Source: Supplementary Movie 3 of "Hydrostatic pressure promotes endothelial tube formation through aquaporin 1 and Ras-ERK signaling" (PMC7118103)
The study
The authors expose cultured human umbilical vein endothelial cells (HUVECs) to hydrostatic pressure (+50 mmHg, or 0 mmHg as control) and test how the cells sense it and which signals follow. One set of experiments uses mercuric chloride (HgCl2) to block water flux through the water channel aquaporin 1.

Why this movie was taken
It is one of four movies for the HgCl2 experiment (solvent or HgCl2, each with or without pressure). This one is listed as the control condition with ethanol, the solvent for HgCl2, and no HgCl2. Cells were grown to full confluence on gelatin-coated glass and kept in serum-free medium. Phase contrast, single panel, no fluorescent marker; one frame every 15 s, printed clock from -60 to 600 s. Scale bar 50 µm. Unsure: a start 1 min before time zero is described only for the pressure movies, but the file order and caption point to this control.

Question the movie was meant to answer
Do the shape and area of the cells change over about 10 min in solvent without added pressure, and if so, how?

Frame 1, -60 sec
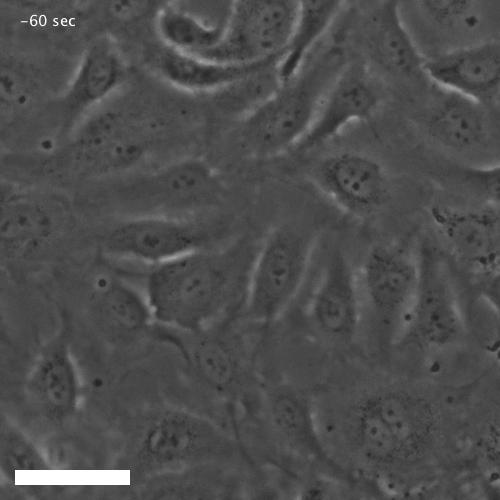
These endothelial cells are resting in a flat, confluent sheet, the form in which they line a vessel and act as its barrier. In endothelium generally, VE-cadherin junctions join neighbours, integrins anchor each cell to its matrix (here gelatin), and actomyosin tension balances both. Cell volume depends on ion and water exchange across the membrane, with aquaporin 1 as a fast route for water. The study asks whether pressure drives water through that channel and so changes cell shape. This control has neither HgCl2 nor added pressure, so it should show how much the cells move and change area on their own, plus any effect of ethanol.

At the start the cells look healthy and well attached. Most are so thin that their margins nearly vanish in phase contrast, while nuclei with dark nucleoli and perinuclear granules, probably mitochondria and vesicles, stand out. Bright halos flank the thicker cells, including spindle-shaped ones and a strongly curved one near the top edge, which are probably less spread or partly overlap their neighbours. The sheet is therefore uneven in height and cell shape, and I see no blebbing, widespread rounding or obvious large gaps. Halo-edged borders will be the easiest places to detect retraction or spreading; thin margins will be harder to judge.

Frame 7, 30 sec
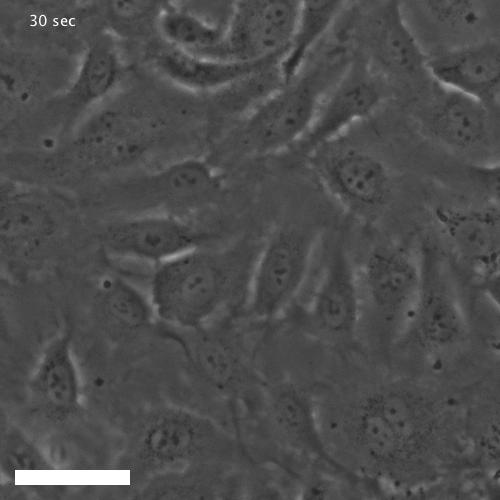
The sheet stays confluent and largely keeps its shape through time zero, as a resting endothelium should: nuclei and most junctional borders remain in place, with no coordinated contraction, swelling or rounding. A small shift shared by the whole field is drift, so it does not count as cell movement.

What does change is local and gradual, and it begins before time zero. In the upper centre, the smooth, bright lower margin of one elongated cell becomes ragged and beaded, and the tip of a flat cell to its left gains small bright specks. These cells are probably remodelling their edges through small actin-driven ruffles or partial retraction where margins overlap. Thickness changes alter the halo too, so the halo alone does not show a loss of area.

In the lower left, a small thick cell draws in its pointed upper end by about 2 µm, at an even pace that time zero does not alter; this fits actomyosin pulling in a weakly attached tip. The nucleus with prominent nucleoli below the elongated cell also creeps about 1 µm relative to its neighbours. So far this fits ordinary turnover, with no visible solvent effect.

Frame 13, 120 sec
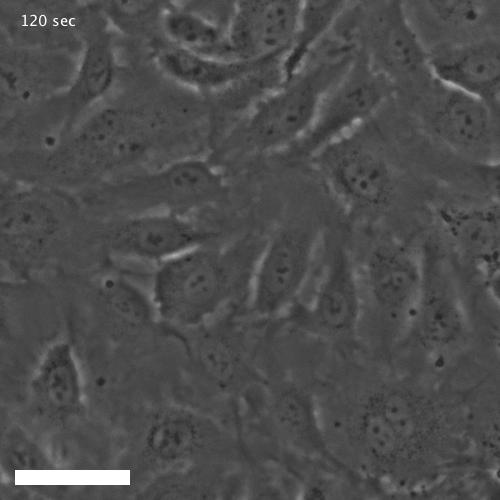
The monolayer stays confluent two minutes after time zero: most borders hold and no gaps open. Without added pressure, the cells show no obvious shared gain or loss of area, although their thin margins prevent a firm measurement.

Individual cells keep moving slowly. The lower-left thick cell draws in its upper end by another 2–3 µm, and the point becomes blunt, as when a weakly attached end retracts. In the upper centre, the elongated cell's lower margin moves out by about 1 µm while its opposite margin stays, so the cell broadens a little there. The nuclei of this cell, of the cell just below it and of the upper-left spindle cell each creep 1–1.5 µm, while the central flat cell's nucleus stays still.

Along the advancing margin, the ragged edge becomes a row of rounded, bright beads, and the underside of the strongly curved cell becomes more irregular. These are probably small ruffles or blebs, formed as cortical actin and membrane attachment are locally rearranged; partial edge retraction could look similar. A slight focus change at 75 s sharpens all edges, so a little of the raggedness may be contrast. Gradual, scattered development argues against a synchronous contraction. Ethanol could contribute, but this movie alone cannot separate that from spontaneous remodelling.

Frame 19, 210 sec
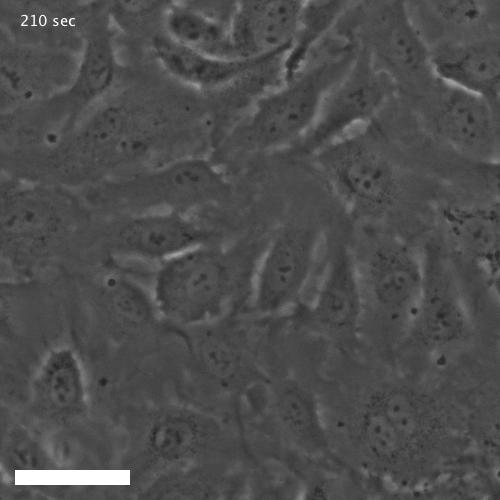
The monolayer stays confluent with most borders in place and no visible gaps, so there is still no sign of a sheet-wide change in area. The liveliest site is still the elongated cell's lower margin in the upper centre. Its separate rounded beads crowd together from about 150 s, and by 165 s their outer end forms one broad, lobed, bright body. The whole bright patch grows from about 94 to 113 µm² and persists to 210 s.

In other cells, blebs usually retract within 1–2 min (PMC4632591), so merging and persistence weaken the simple bleb reading. The cell could be folding a ruffle, or adjacent fluid-filled blebs or clefts between overlapping margins could be joining. The brightness fits a low-density, watery content, but halo prevents certainty, and a bigger bright body does not prove that the cell swelled.

The lower-left thick cell retracts its upper end by a further 3–4 µm, its fastest so far, and the nucleus begins to follow. This is one cell shortening at one end, not a coordinated contraction.

A dark granule also emerges from the strongly curved cell's region at 150 s and reaches the right part of the flat cell below by 180 s. It remodels no margin. The remodelling stays local, occurs without added pressure, and cannot yet be attributed to ethanol.

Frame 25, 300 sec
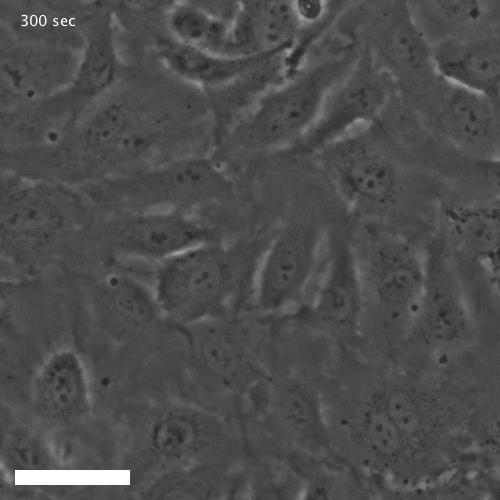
The attached sheet stays confluent without a coordinated area change, while edge remodelling continues locally. The dark granule travels about 18 µm along the flat cell's right border in the upper centre, pausing between jumps of up to about 0.5 µm/s, and by 285 s sits over the neighbouring cell's tip. Stop-and-go motion would fit a vesicle hauled along microtubules by motor proteins. However, it arrived from the region of the curved cell and now passes from one cell onto another, so it is more likely a particle loosely held on the cell surface. A nearby granule that stays put is probably inside the cell or firmly stuck.

The round body beside the strongly curved cell appears between 240 and 255 s, then drifts toward the top edge. The cells beneath keep their outlines, so it is probably a floating cell or fragment rather than a sheet cell rounding up.

The lobed bright body persists at nearly the same size but starts to dim, which further weakens a simple bleb reading. In the lower left, the small thick cell's retraction slows to about 2 µm in this interval, leaving its upper end smooth and round, with the nucleus about 3 µm from its starting place. Individual cells can change shape without added pressure.

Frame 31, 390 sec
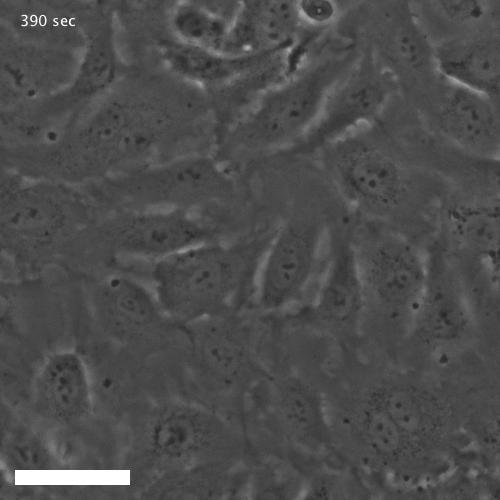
The sheet remains confluent without a coordinated gain or loss of area, while one cell begins to spread. Near the centre, a flat cell pushes its left and upper-left margin over the bright strips that separated it from its neighbours: the edge advances about 2 µm and the strip above its corner closes. The bright area shrinks by roughly a tenth, from about 210 to 185 µm². This is probably a local lamellipodium, which confluent HUVECs form often at rest (PMC4320108), though a change in overlap could look similar.

In the upper centre, the elongated cell's broad bright body divides again into a row of beads with an outer lobe by 390 s, without losing much overall size. Its main borders hold, so this looks like local rearrangement rather than whole-cell shrinkage. The cell may be reshaping a ruffle or fused blebs, or fluid may be redistributing in clefts between overlapping margins.

The dark granule had only paused at 285 s: it wanders back and forth around the cell tip, shifting about 2–4 µm per frame but ending only about 4 µm away. Such wandering weakens the case for directed transport and favours a loosely held surface particle. The round body likewise shifts back and forth and tilts near the top edge, as a loosely tethered floating cell or fragment would.

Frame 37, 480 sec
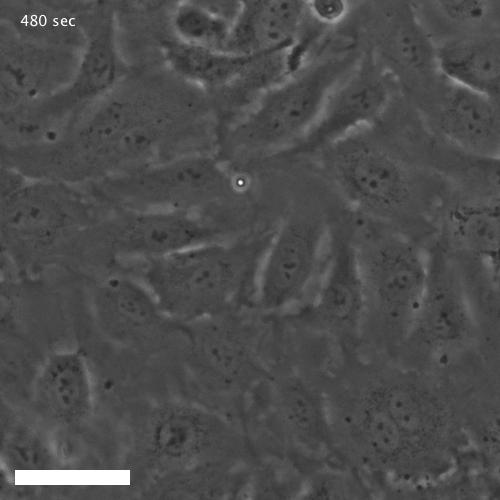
The sheet stays confluent with no shared change in area, while the central flat cell goes on spreading. Its left edge advances about 3 µm further, at roughly 2 µm/min, and the bright space beside it narrows from about 185 to 163 µm². Local protrusion is the likeliest cause, although changed overlap with its neighbour could look similar. The elongated cell's beaded margin narrows a little, continuing its slow relaxation, and the lower-left thick cell's retracted end becomes straight and flat-topped.

Loose material moves in the medium above. A bright speck travels from beneath the strongly curved cell to just past the flat cell's tip, about 60 µm in all. It slows from about 1.6 µm/s to below 0.4 µm/s and crosses cell borders without deforming them. Its changing rings show movement through focus, so it is probably debris or a shed fragment carried by fluid and settling, not a vesicle within a cell.

The dark granule leaves the tip at 405 s and crosses the cell to which that tip belongs, below its nucleus, to that cell's lower border: about 27 µm in 90 s. A particle that has now passed over more than one cell is not a vesicle inside any of them, so the surface-particle reading is much stronger.

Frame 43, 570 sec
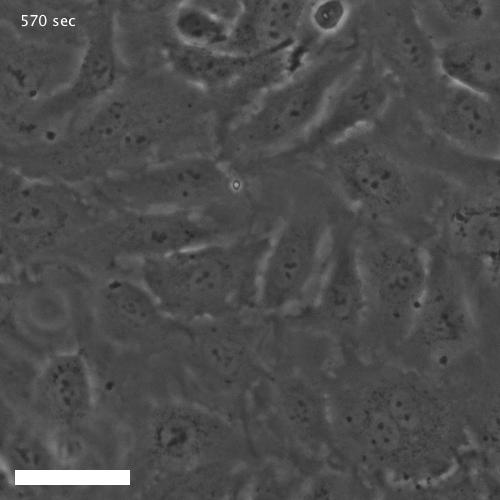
The endothelial sheet stays confluent to the end of this interval, close to ten minutes without added pressure. Nuclei and main borders hold their places, so there is no evident common swelling or shrinkage, while individual margins keep remodelling. Near the centre, the flat cell's left edge advances a further 1–3 µm, most at its upper corner, and becomes sharper, while the bright space beside it shrinks only slightly. This supports slow local protrusion that is now tailing off, though a change in overlap remains possible. In the upper centre, the elongated cell's margin remains a lobed strip that dims a little, so its relaxation has nearly stopped short of the original smooth edge.

The dark granule dwells near the lower border of the flat cell on the left, then moves about 8 µm toward that cell's nucleus after 540 s, at roughly 0.3 µm/s. Taken alone this would resemble motor-driven vesicle transport. Because this granule crossed other cells to get here, its run toward the nucleus is probably chance wandering or medium flow at the surface.

The bright speck now only wobbles near the flat cell's tip, as a settled, loosely held fragment would. The broad, faint ring appearing over the left-hand cells at 570 s is probably out-of-focus floating material, not a cell response.

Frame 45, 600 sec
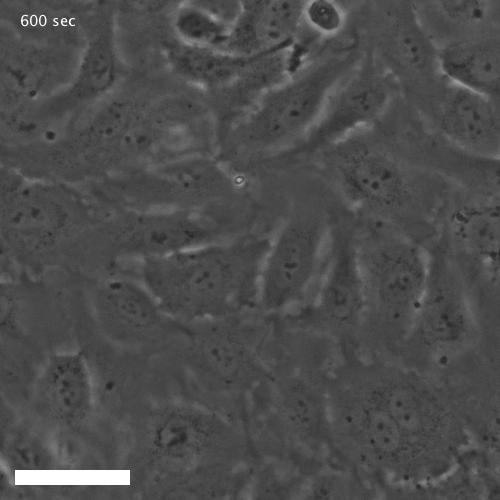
The endothelial sheet ends the ten minutes confluent, with nuclei and main borders still in place. Without added pressure, its cells show no evident shared contraction or swelling. Their thin margins leave small area changes unmeasured, and ethanol's effect cannot be separated without untreated cells. The elongated cell keeps the lobed strip left as its bright body dimmed, and the flat cell near the centre shows no clear further edge advance.

Drifting material explains the interval's largest change. The faint ring crosses roughly 95 µm of cells in 30 s, at a steady 3 µm/s or so, and leaves their borders intact. This supports an out-of-focus object carried by medium flow. Its overlap also explains why the flat cell's nucleoli seem to fade at 600 s.

Over that cell, the dark granule shifts toward the nucleus by about 4 µm, then about 2 µm. These steps are no larger than its earlier wandering across several cells, so they are better read as movement of a surface particle than as vesicle transport. The ring shows that the medium is moving at this moment, and the same flow may be nudging the granule.

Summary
HUVECs form a thin barrier sheet in which junctions, matrix adhesion and actomyosin tension are known to balance one another. From -60 to 600 s this sheet stays confluent, with no evident synchronous contraction or swelling. Individual cells still remodel. The lower-left thick cell draws in its pointed upper end from the first frames, mostly by 210 s and by about 12 µm in all, ending flat-topped. The upper-centre elongated cell broadens by about 3 µm; its lower margin becomes beaded by 120 s, gathers into a lobed bright body by 165 s, subdivides by 390 s and remains a dimmer lobed strip. A flat cell near the centre advances its left margin by about 5–10 µm from roughly 300 s to 570 s, covering bright spaces beside it.

Several thick cells also shift: four nuclei creep about 4–6 µm over the movie, while the central flat cell's nucleus stays within 1 µm. Some thick cells lose their halos although fine detail stays sharp, so gradual flattening is more likely than defocus. Floating or loosely held material accounts for the round body (255 s), the bright speck, the faint ring and the wandering dark granule.

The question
The movie answers it partly. In ethanol without added pressure, cells show no abrupt or coordinated change in shape or area, and time zero brings no visible step. Individual cells change shape steadily in different directions: one retracts an end, one broadens, one spreads. The bright space left of the central flat cell falls from about 220–240 to 153 µm², mostly after 270 s. I therefore cannot claim constant area: thin borders and overlap hide many outlines, and I did not trace whole cells. The paper's control movie without ethanol also rearranges progressively over the same time, so ethanol is not needed for such remodelling, though one movie each cannot exclude a smaller effect. This movie cannot show what pressure or HgCl2 does.

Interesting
First, the elongated cell's margin forms beads that join, dim and divide over minutes. This could be a folding ruffle, fused blebs or fluid in a cleft between overlapping cells. Blebs elsewhere usually retract in 1–2 min (PMC4632591), so single blebs are unlikely. I am confident of the sequence, not the cause. Membrane and actin labels with confocal sections, plus a medium-filling dye, would distinguish these.

Second, retraction in one cell and spreading in another proceed without pressure while the sheet stays closed. Frequent local lamellipodia are known in resting HUVEC monolayers and probably help to seal them (PMC4320108). Confidence is high for the displacements, moderate for protrusion as the cause, and low for flattening. A junction label, height imaging and a longer baseline would test whether neighbours pull or push one another.

Third, a dark granule looks at moments like a motor-driven vesicle, even running toward a nucleus after 540 s. Followed from 150 s, it wanders over more than one cell by about 4 µm per frame, roughly as expected for a micrometre-sized particle diffusing near a surface with slight flow. I am fairly confident that it is a surface particle; a membrane label or a gentle medium exchange would confirm it.

